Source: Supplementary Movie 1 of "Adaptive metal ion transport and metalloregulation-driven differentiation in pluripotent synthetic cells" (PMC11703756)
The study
The authors build cell-free synthetic cells from giant unilamellar vesicles (GUVs) of POPC lipid. They load them with metal-free, dormant metalloenzymes and use ionophores, each selective for one metal ion, to test whether letting that ion cross the membrane switches on the matching enzyme.

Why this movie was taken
It belongs to the single-enzyme tests. The GUVs contain apo-urease, which needs Ni2+ to split urea into ammonia and carbon dioxide. NiCl2 is outside; urea can cross the membrane. Ionophore A ("Ni ionophore" in the frames) carries Ni2+. Magenta is the membrane dye. Cyan inside the vesicles is most likely the urease sensor, a pH indicator that is brighter at higher pH; the caption names only the membrane colour. Single-panel confocal movie, 163 frames. The printed clock runs from 00:00:00 to 01:21:00, apparently h:min:s, so about 30 s per frame. Labels show what has been added. Scale bar 20 µm. Vesicles can drift when solutions are added.

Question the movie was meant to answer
Do the vesicles' membrane and internal signal change or stay the same with urea and then the Ni ionophore present, and if they change, how and when?

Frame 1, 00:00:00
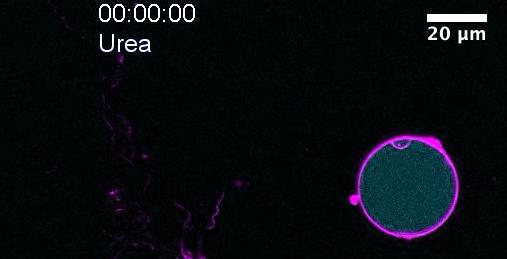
The system is a synthetic cell caught in its dormant state: one sealed POPC vesicle, about 33 µm across, holding a urease that lacks its metal. In well-studied ureases, two Ni2+ ions in the active site bind and activate urea and water, so the apo-enzyme should be unable to split urea. Here urea can cross the bilayer, but Ni2+ is charged and should stay outside. Substrate and enzyme can therefore meet while the cofactor is kept away. The Ni ionophore would wrap the ion in a lipid-soluble complex and carry it through. If the urease then assembles its active site, the ammonia it makes should take up protons, raise the internal pH and brighten the sensor.

At this moment only urea is labelled as present. The membrane dye traces a continuous, round bilayer, and the presumed pH sensor fills the lumen evenly and dimly with almost none outside, so the vesicle is intact and retains its contents. A small vesicle or inward bud sits against the inner face, extra lipid is attached outside, and loose lipid strands lie nearby, probably left over from vesicle formation. The dim lumen fits a low starting pH and inactive urease, but one frame gives only a baseline; steady signal in urea alone would be the real test.

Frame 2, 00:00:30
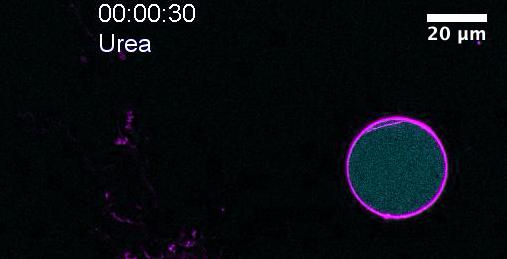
The synthetic cell stays dormant through its first 30 s in urea. The sensor remains about as dim and even as before, with almost none outside, so there is no sign of ammonia raising the internal pH or of contents leaking out. That is what metal-free urease should give, but half a minute cannot exclude slow activity or slow urea entry.

The vesicle keeps its diameter and round outline, so no osmotic swelling or shrinkage is visible. It has been carried about 7 µm, several times what Brownian motion should give a body this large in 30 s, and the loose lipid strands have also shifted, so liquid flow is the likely cause. The attached lipid has largely left the optical section, and the inner bud is replaced by a thin, straight membrane strand spanning a shallow arc of the wall. The vesicle probably rolled or shifted in focus, showing another part of the same internal membrane; flow-driven stretching into a tubule is also possible.

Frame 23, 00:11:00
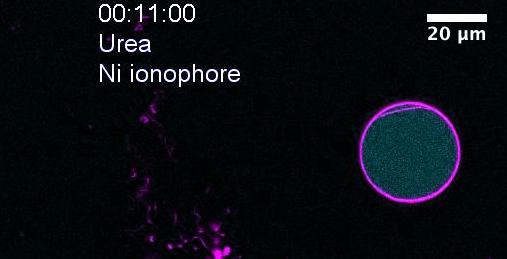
The synthetic cell remains dormant through at least 9 min of urea alone, which is the control the first frames could not supply. The sensor stays dim and even, so apo-urease shows no detectable activity before the ionophore. The Ni ionophore is first labelled between 9 and 11 min, and at 11 min the lumen is still not visibly brighter. That is plausible this early: the ionophore must enter the bilayer and ferry in Ni2+, urease must bind it, and ammonia must overcome the internal buffering.

The membrane stays sealed and about 33 µm wide, with no visible swelling or leakage. The kinked outline at 7.5 min is probably a jolt during the line-by-line scan rather than bending, since the vesicle is round again by 9 min, displaced about 5 µm. Handling or liquid flow is likely.

The internal strand persists unchanged, which weakens my flow-stretched tubule idea; it is probably a membrane sheet seen edge-on, closing off a cap that holds little sensor.

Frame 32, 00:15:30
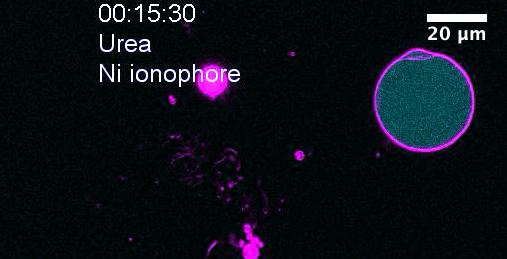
The dormant enzyme has probably begun to switch on. The presumed pH sensor, steady in urea alone, starts to rise at about 14 min, some 4 min after the ionophore label, and by 15.5 min is about a third above its starting level. The vesicle keeps its diameter, so concentration by shrinkage does not fit. The simplest reading is that the ionophore has carried in enough Ni2+ for some urease to work, and ammonia is taking up protons.

Over the same minutes the surroundings gain a faint, uniform glow. Trace sensor outside could be reporting escaped ammonia, though leaked sensor or stray light is possible. In other POPC vesicles with active urease, ammonia passing through the shared medium was proposed to synchronise the pH switch (PMC9007528), so neighbours out of view may contribute here. An ionophore that exchanges Ni2+ for protons could also raise the pH, so a urea-free control would matter.

The membrane remains sealed. An outer lipid clump appears at its base and moves along the wall without matching rotation of the internal strand, so the clump probably slid with the flow. At 15.5 min the cap over the strand bulges outward. That may be the closed-off pocket rounding up, but the vesicle also moved about 3 µm, so scan distortion is possible.

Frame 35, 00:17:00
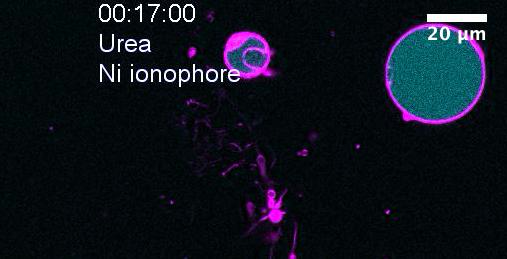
Urease in the large vesicle probably continues to work, and this is the fastest part of the response: the presumed pH sensor gains about another 30% in 90 s, most steeply around 16 min, and stays evenly spread. The vesicle remains round and close to 33 µm wide, so the rise again cannot be explained by shrinkage. A gain of this kind fits Ni2+ entering and activating more enzyme while ammonia titrates the internal buffer, although fluorescence alone cannot give the rate of catalysis. The faint, uniform glow outside also creeps up.

The bright lipid ball nearby turns out to be a second synthetic cell, about 15 µm across. Its sensor-filled lumen appears first, then a thick lipid patch on its wall, then a nested vesicle that also holds sensor. Their quick succession suggests rolling or rising through the optical section rather than new vesicles forming. Its earlier brightness is unknown, so its activation cannot be judged.

Both vesicles and the lipid debris travel about 10 to 14 µm in the same direction, pointing to flow. The cap's bulge is gone within 30 s, so my pocket-rounding idea is weakened; rotation or scan distortion is likelier.

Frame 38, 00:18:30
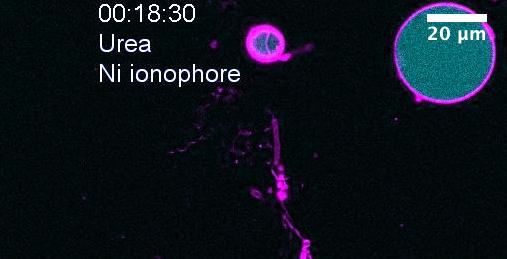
Urease in the large synthetic cell probably remains active, but the rise is slowing: the presumed pH sensor gains about 14% over these 90 s, half the previous step, and now stands at nearly twice its starting level. The signal stays even across the lumen. The vesicle remains round and close to 33 µm wide, so ammonia production still explains the signal better than shrinkage. The slowing could mean that ammonia escape is catching up with production or that the sensor nears its ceiling. The surroundings remain far dimmer than the lumen, so the ionophore has caused no gross leakage.

The small vesicle appears to shrink from about 15 to 13 µm while its rim thickens and its nested vesicle becomes a curved partition. Probably the optical section is nearing its pole, where sloping membrane looks broad; real shrinkage or membrane rearrangement is possible. Its sensor brightness is therefore a poor measure of activity.

A lipid bud on its wall becomes a hollow protrusion, then a thin tail, while nearby lipid lines up into a straight strand. Both vesicles travel about 7 µm the same way, so flow probably draws out or reorients this lipid.

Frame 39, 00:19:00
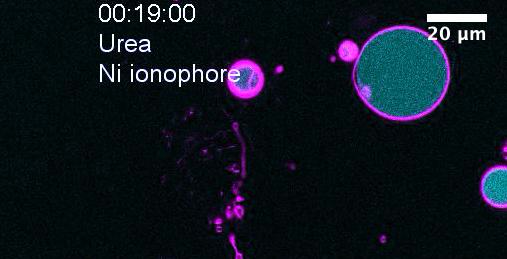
Urease activity cannot be read as advancing over this half minute. The presumed pH sensor in the large synthetic cell drops by about 14% in one step, though still even, while the faint glow outside gets slightly brighter. The vesicle measures about 31 to 32 µm, slightly less than before, and has moved about 16 µm along with its neighbours, so flow has probably rolled or shifted it in the optical section. A change of section explains a simultaneous loss of width and brightness better than re-acidification or leakage, though neither is excluded.

Rolling also fits the internal membranes: a bud again lies against the inner wall, beside a thin crescent with little sensor, which supports a closed-off cap. A 7 µm lipid-rich body now touches the outside; it may be multilamellar or a small vesicle cut near its pole.

A third synthetic cell, about 14 µm wide, enters with a brighter lumen. Its greater membrane area per volume could speed Ni2+ loading, but different sensor content is equally possible. The second vesicle keeps its partition, while its tail now appears as a separate spot, either detached or linked out of focus.

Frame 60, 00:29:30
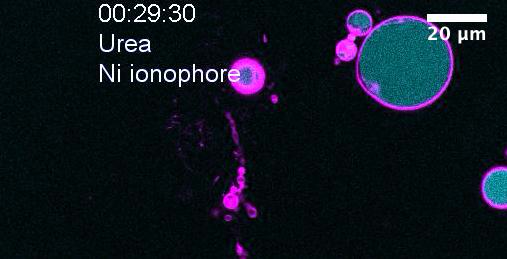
The large synthetic cell's internal pH appears to have levelled off: over ten minutes the presumed sensor stays even and brighter than before the ionophore, with no further rise visible. Urease need not have stopped. Neutral ammonia crosses POPC bilayers readily, so its escape may now balance production; the sensor could also be near its ceiling, or bleaching could hide a slow rise. The third synthetic cell also stays bright without an obvious trend.

The large vesicle holds about 32 µm and its surroundings stay dark, so prolonged ionophore exposure has caused no visible swelling, rupture or leakage. It drifts only about 4 µm, so flow has largely subsided.

A sensor-filled vesicle beside it appears as a solid spot at 22.5 min, then shows a widening lumen, reaching about 8 µm. A haze there beforehand suggests it entered the optical section rather than grew. The second vesicle's rim thickens as its lumen narrows, fitting a section closer to its pole. The adjoining lipid-rich body shows small sensor-containing spaces, favouring a multilamellar vesicle.

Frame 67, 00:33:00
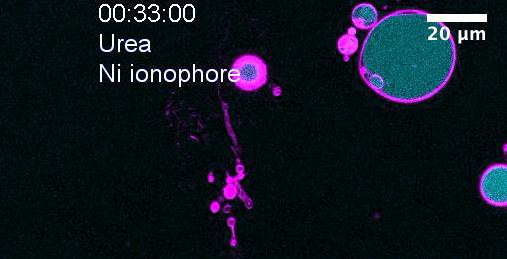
The large synthetic cell stays on its pH plateau: the presumed sensor is even and about as bright as at 29.5 min, and the third synthetic cell also shows no clear change. Urease may still be working with ammonia escape balancing production, but a steady signal cannot distinguish this from an enzyme that has slowed or stopped, or from a saturated sensor. The bilayer remains sealed, about 32 µm across, with nothing visible leaking out.

The hazy patch at the inner wall gradually resolves into a thin-walled ring about 5 µm wide, with sensor signal inside. It is probably a nested vesicle or inward bud coming into focus rather than forming now. Whether it still connects to the outer membrane is unresolved.

The small neighbouring vesicle shows a lipid-rich patch on its wall, again probably from a changed section. Among the loose lipid, a hollow tubule becomes clearer and another piece ends as two beads joined by a thin neck. Membrane tubes under tension can pearl this way, but reorientation would also reveal an existing shape.

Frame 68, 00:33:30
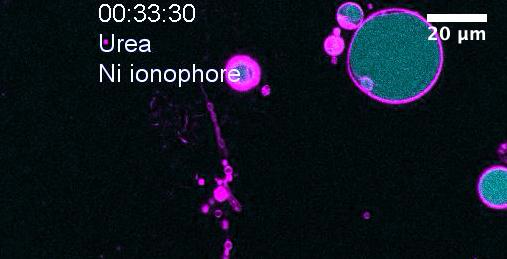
The large synthetic cell holds its pH plateau: over this half minute the presumed sensor stays even and shows no change beyond noise, and the third synthetic cell also looks steady. This adds no new evidence about whether urease is still turning over. The large vesicle remains sealed and about 32 µm wide.

What changes is position. The large vesicle moves about 4 µm with its small neighbour and the lipid-rich body, which keep their spacing, so the three are probably adhered or tethered. The loose lipid moves almost as far, the second vesicle about 2 µm and the third less than 1 µm. Such uneven drift suggests flow that varies with place or height, or drag from nearby surfaces.

The nested vesicle's sharp ring blurs into a smaller hazy patch, and the lipid spot beside it vanishes. Both probably left the optical section, supporting a focus change over new budding. The neck between the two lipid beads is no longer visible, but hiding out of focus is as likely as breakage.

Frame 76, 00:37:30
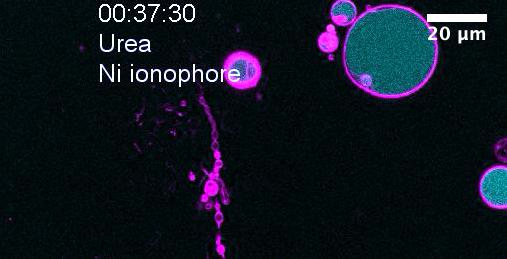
The large synthetic cell stays on its pH plateau for another four minutes: the presumed sensor remains even with no change beyond noise, and the third synthetic cell also looks steady. Continued urease turnover balanced by ammonia escape is still possible but unproven. The bilayer keeps its seal and its width of about 32 µm, so there is still no visible osmotic or leakage cost to the ionophore. The cell drifts only about 2 µm with its attached neighbours.

The loose lipid shows more of its structure. The hollow tubule, previously separated from the lipid clump by a blurred gap, now runs into it through a chain of beads. Below the clump, a lemon-shaped swelling is drawn out into thin necks, which favours hidden rather than broken connections and fits fluid membrane under tension. The chain blurs and sharpens along the way, so it probably came into focus rather than pearled now.

The second vesicle's lumen and internal partition also become clearer, probably because its section shifted away from the pole.

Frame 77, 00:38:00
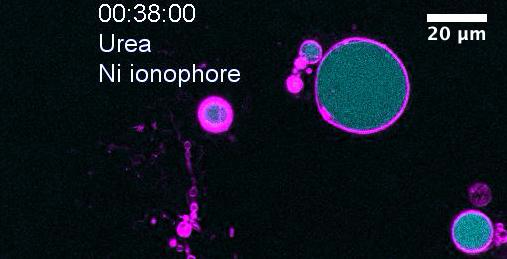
The large synthetic cell keeps its pH plateau through a sudden displacement, apart from a small dip: the presumed sensor falls by about 4%, and the third synthetic cell falls by about as much. A dip shared by two cells within 30 s of a move is better explained by a changed optical section than by a pH change in either. The bilayer survives intact, still about 32 µm across, with the exterior no brighter, so neither leakage nor osmotic stress shows.

All the vesicles and the loose lipid move about 15 to 18 µm in the same direction within 30 s, unlike the uneven drift at 33.5 min. That points to bulk flow, perhaps from handling, or a stage shift. The small neighbour and lipid-rich body swing slightly around the large vesicle while staying close to it. A chain of lipid beads now visibly links these two, supporting a tether between them.

The nested vesicle is no longer visible, and a lipid-rich thickening lies on the wall near its former site. It probably rolled out of the section, though flattening against the wall is possible. The second vesicle's thicker rim and blurred tubule also fit a focus change.

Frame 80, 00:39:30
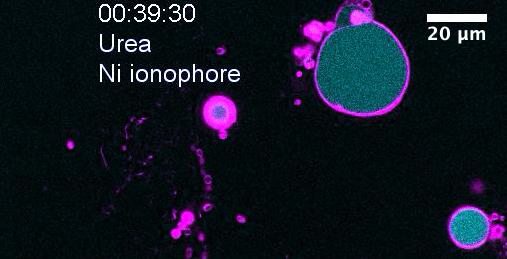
The large synthetic cell may be starting to leave its pH plateau: the presumed sensor, still even, slips by another 2 to 3% in 90 s, while the third cell recovers slightly. That is too little to call re-acidification while the section is changing. The large cell stays about 31 to 32 µm across with no visible leak, though its outline turns slightly egg-shaped where other membranes press against it.

A second compartment now shows on the large cell. A thin, shallow wall separates its main lumen from a dome holding weaker sensor, and within the dome a small sensor-filled vesicle first spans the boundary, then appears as a ring, then a solid lipid-rich ball. The dome is probably the closed-off cap seen earlier, or else an adhered vesicle, coming into section as the cell rolls; three frames are too few to claim budding. The lipid thickening slides along the wall by roughly 15°, while the dome's vesicle does not follow, so this is not simple in-plane spinning.

Lipid-rich bodies and tiny vesicles replace the small neighbour beside it, again suggesting another level of the same attached cluster. Unequal drift, about 5 µm here but 1 to 2 µm for the third cell, fits local flow.

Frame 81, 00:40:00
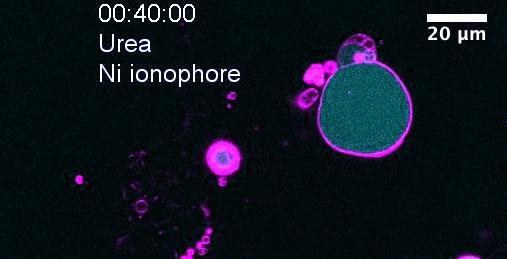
The presumed pH sensor in the large synthetic cell dims again, by about 6% in 30 s, but stays even. The step comes with a large move, so a changed optical section can account for it, and it cannot be called re-acidification. All three cells shift about 13 to 16 µm the same way, so bulk flow or a stage shift is again likely. The third has almost left the field and can no longer serve as a full comparison.

The large cell remains about 31 µm wide with no visible breach, and one flank is flattened. The shift brings the whole dome into view: a compartment roughly 12 µm wide, bulging outward across a thin shared wall and holding several small vesicles. This favours an adhered or partly fused vesicle over my closed-off cap idea. Its weaker signal could mean less sensor or lower pH.

An oval vesicle with internal compartments and little visible sensor now appears where lipid-rich bodies and tiny vesicles lay, probably through rotation or a focus change.

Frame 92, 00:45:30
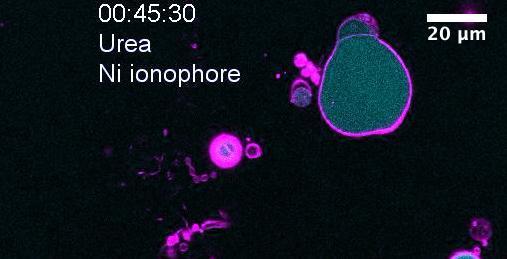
The large synthetic cell has left its pH plateau: with the vesicle drifting only slowly, the presumed sensor falls steadily by about 10% in 5.5 min. The main lumen's cross-section does not shrink, and the dome's weaker signal shows no comparable fall, so the loss seems to belong to the main lumen. Ammonia leaving faster than urease replaces it, slow loss of sensor, or bleaching could each contribute.

The cell also changes shape, from nearly round to pear-shaped: about 31 µm wide still, but roughly 2 µm longer toward the dome, with one shoulder turning slightly concave by 45.5 min. A taut sphere could not do this, so the membrane probably has spare area, from slight water loss or lipid drawn from the attached deposits. Adhesion or fusion at the dome could then pull the neck out, though a tilting section through an already lopsided cell may contribute.

The shared wall is fainter than the outer membrane and bows into the dome. That suggests a single bilayer partition, as in hemifusion, rather than two adhered membranes, but dye orientation could mislead.

The oval neighbour does hold sensor, correcting my last note; its filled compartment comes clearly into section by 43 min. Its lipid-rich companions separate and regroup, probably through rotation.

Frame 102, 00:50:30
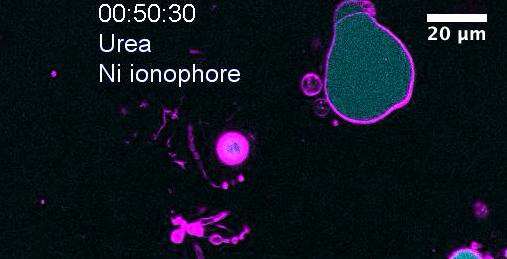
The large synthetic cell keeps deforming while its sensor signal keeps falling: another 10% or so in five minutes, gradual and even. The third cell, though cut by the edge of the view, still looks as bright as before, so bleaching common to all vesicles or a change in the shared medium is a poor explanation. Loss of ammonia or sensor from this cell fits better, but the two cannot be told apart.

The main compartment lengthens by about 3 µm toward the dome and narrows by about 1 µm. The flank leading to the dome straightens, and a second hollow deepens gradually beside the lipid-thickened wall, visible from about 46.5 min. That steady progress favours real slackening of the membrane over a tilted section alone. Urease products trapped as ions should draw water in, so if the cell is deflating, evaporation concentrating the outside medium is a likelier cause; extra lipid joining the bilayer could also supply area. The thick patch, perhaps stacked or adhered membrane, may bend differently from the single bilayer at its edge.

Beside it, the sensor-filled neighbour gives way to a ring with nested membranes, while the lipid balls fade one by one. The second vesicle's companion also disappears, so these are probably focus changes or rotation.

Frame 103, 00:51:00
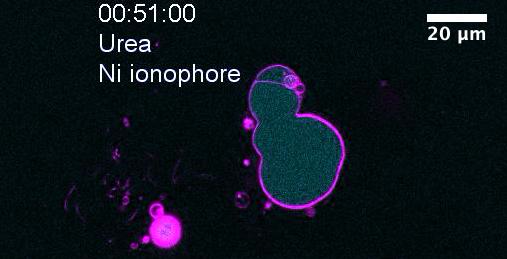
The large synthetic cell now appears as two open lobes, but part of this is probably a new view. A 17 µm upper lobe sits between the dome and the main body, joined through a neck about 12 to 13 µm wide with no membrane across it. The two lobes are equally bright, as expected if sensor mixes freely between them. All structures moved about 35 µm the same way, and the second vesicle and loose lipid changed appearance, so bulk flow or a stage shift probably came with a focus change.

The underlying shape still needs spare membrane, consistent with the earlier lengthening. One side of the neck bends sharply where strongly labelled wall meets thinner wall. Perhaps stacked bilayers there resist bending while the single bilayer beside them bulges. The deepening hollow has mostly flattened, which weakens it as evidence of steady slackening.

The presumed pH sensor drops by about a quarter in this single step, while staying even. The dome also looks dimmer, so the new section probably explains much of the fall; opening into a lumen that held less sensor is another possibility. Sudden re-acidification is not needed, and no breach of the outer membrane is visible.

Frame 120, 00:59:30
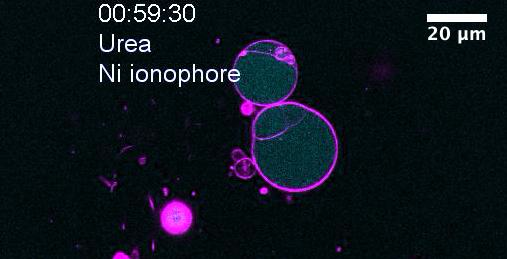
The large synthetic cell divides into two main compartments. From 51 to 55 min a fold at the strongly labelled shoulder cuts steadily inward. From about 54 min a faint membrane also runs from that shoulder across the body, so at 55.5 min the upper lobe still opens through a narrow neck into a side bulge, while the bulge is already walled off from the main lower lumen. By 56 min no opening is visible, though a thin neck between upper lobe and bulge could persist out of plane. The upper lobe rounds up from about 17 to 21 µm and the lower outline settles near 28 to 29 µm, the bulge becoming a pocket inside it. The gradual order favours real constriction over a mere change of view.

If both are cut near their equators, they together hold about the original sphere's volume but nearly 20% more membrane area, far beyond what POPC can stretch. That weakens my deflation idea and favours lipid supplied from folds or deposits, unless a lobe was hidden earlier.

The presumed pH sensor supports separation. Equal at 51 min, the main lower lumen loses about a quarter of its signal while the upper barely changes, and the pocket lies between them. Bleaching and medium changes should affect both, so the lower lumen is probably losing sensor or base faster. Nothing shown links the division itself to urease.

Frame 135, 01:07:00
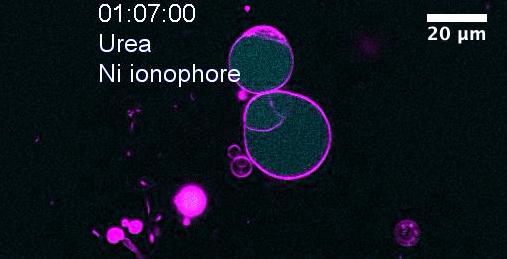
The two compartments stay apart for another 7.5 min, still touching at a narrow contact and holding their sizes of about 21 and 29 µm. That persistence supports the constriction in my last note, although a thin connection out of plane remains possible. The lower cell's flattened flank rounds out by about 62 min, as a membrane under tension would after the split.

The presumed pH sensor keeps telling the lumens apart. The upper compartment is steady, while the main lower lumen dims by a further 5 to 10%. The pocket inside the lower outline is nearly as bright as the upper compartment and clearly brighter than the lumen around it, so it probably belongs to the upper compartment and is joined to it by a narrow neck, with its wall keeping it apart from the lower lumen.

The internal membranes are still changing. The pocket's wall gradually curves into a rounder shape, with a faint arm reaching toward the contact, so its earlier flattening was not a lasting trend. At the upper cell's far pole, strongly labelled membrane spreads from about 63 min until it fills the cap and hides the nested vesicles. Probably the cell is tilting to show a folded or stacked patch obliquely; collapse of the cap is possible. A vesicle with nested membranes and little visible sensor drifts in, probably carried by flow.

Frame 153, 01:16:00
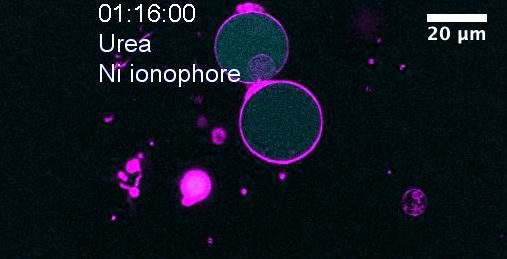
The upper compartment takes back the pocket that lay inside the lower cell's outline. The lower cell first draws to a point at the contact at 70 min. At 71 min the contact opens and the upper lumen runs straight into the pocket through a wide neck; at 71.5 min the upper compartment is teardrop-shaped, with a nested vesicle in the neck. By 72 min both compartments are round, the pocket is gone, and the nested vesicle, about 9 µm wide, lies inside the upper one.

The upper compartment widens from about 21 to 24.5 µm and the lower outline shrinks from about 28.5 to 27 µm, with little change in combined volume. This need not be fluid passing between the two main lumens: the lower outline had included the pocket. The presumed pH sensor agrees, since the pocket matched the upper compartment beforehand and the upper one does not dim afterwards, as it should if the dimmer lower contents had flowed in. A narrow neck probably survived since the division and then reopened, letting tension in the outer membrane round up the branched shape in about a minute.

Lipid gathers at the contact, and the far cap compacts into an outer clump, perhaps giving up membrane, though rotation could contribute. The lower lumen is slightly dimmer after the event and then steady, and the outside glow does not change, so no burst of leakage shows.

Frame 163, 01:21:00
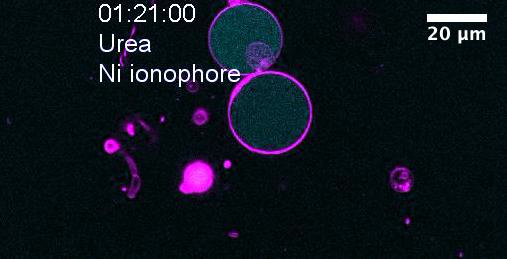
The reshaped synthetic cell has settled. Its two compartments stay round and touching, at about 24.5 and 27 µm, while they drift about 5 µm together. The nested vesicle stays by the contact, where lipid gathers at its base, so it is probably tethered there. The lipid wedge on the lower compartment thins into a crescent along its wall, probably spreading over the surface, though rotation could look similar.

The presumed pH sensor is steady in both lumens, but the lower one holds only about two thirds of the upper one's signal. Small molecules should even out across a wide neck within minutes, so the two are probably closed off from each other, as the gap since their division suggests. Nearby lipid balls and tubules prove hollow as they turn through focus.

Overall, the sensor stayed steady in urea alone, nearly doubled within minutes of the ionophore, held for about 18 min, then fell to about its starting brightness in the upper compartment and well below it in the lower. The rise fits Ni2+-activated urease. A signal below the starting level, at constant or rising pH, would require loss, bleaching or quenching of sensor, so the fall cannot be read as pH alone. The late reshaping has no shown link to urease.

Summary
Each synthetic cell is a POPC vesicle holding metal-free urease. Urea can enter, but the enzyme should stay dormant until the ionophore carries Ni2+ across the bilayer. Active urease makes ammonia, which takes up protons and should brighten the pH sensor; the paper's three-enzyme movie names the same internal signal as the urease sensor. In the large vesicle the sensor stayed within about 1% in urea alone. The ionophore label appeared at 10 min. The sensor began to rise at about 14 min, fastest near 16 min, and reached nearly twice its starting level at 18.5 min, at constant diameter. A faint glow outside rose over the same minutes.

After a step down at 19 min, when the cell shifted in view, the signal held a true plateau until about 37 min. It then fell, partly in steps at sudden moves and partly gradually while the cell was nearly still. Meanwhile the vesicle became pear-shaped (40 to 50 min) and divided (51 to 56 min). The lower lumen went on dimming while the upper barely changed. At 71 min the upper compartment took back a pocket that had lain inside the lower outline. At 81 min the upper was near its starting brightness and the lower well below it.

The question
Partly answered. With urea alone, membrane and sensor kept their state apart from drift. About 4 min after the ionophore label the sensor began to brighten; compare 0, 11, 15.5 and 18.5 min. This supports Ni2+-activated urease, but no movie here omits urea, enzyme or Ni2+, and one vesicle was followed through the switch. Ammonia from unseen neighbours may have helped: in other POPC vesicles with urease it was proposed to synchronise the pH switch (PMC9007528). The response was a plateau of about 18 min, then a decline (compare 37.5, 50.5 and 81 min). The membrane never lysed, but a dim exterior cannot exclude slow leakage, since escaped sensor is diluted. The movie cannot say whether ionophore, enzyme products or handling caused the reshaping.

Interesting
1. The late dimming was not the same everywhere. The third vesicle still looked bright at 50.5 min, when the large one had lost over a quarter of its plateau signal, and later the lower compartment faded beside a steady upper one. Uniform bleaching or a change in the medium therefore fits poorly. Slow sensor loss, ammonia loss or quenching by Ni2+ remain possible. In the three-enzyme movie the sensor also peaked and then faded, but a lipase acts on that membrane. I am fairly sure of the dimming, not its cause. Test with a ratiometric sensor, an inert lumen dye and a late ammonia pulse.

2. The large vesicle divided into two compartments with roughly 20 to 25% more membrane area than the original sphere and about the same volume. Attached or folded lipid may have supplied the area. In POPC/oleic acid vesicles, urease-driven budding combined osmotic deflation with loss of fatty acid from the membrane (PMC8306738), a route not available to pure POPC. I am moderately sure of the division, less sure of the area source. Test with z-stacks and bleaching of lipid deposits, with and without ionophore or urea.

3. The upper compartment's sudden growth was probably recovery of its own pocket. The pocket matched the upper compartment's sensor level, opened into it at 71 min, and the upper lumen did not dim as it would if the lower contents had entered. A narrow neck probably persisted between upper compartment and pocket. I am fairly sure the two main lumens did not mix. Test by bleaching the pocket alone and watching whether it recovers from the upper or the lower lumen.

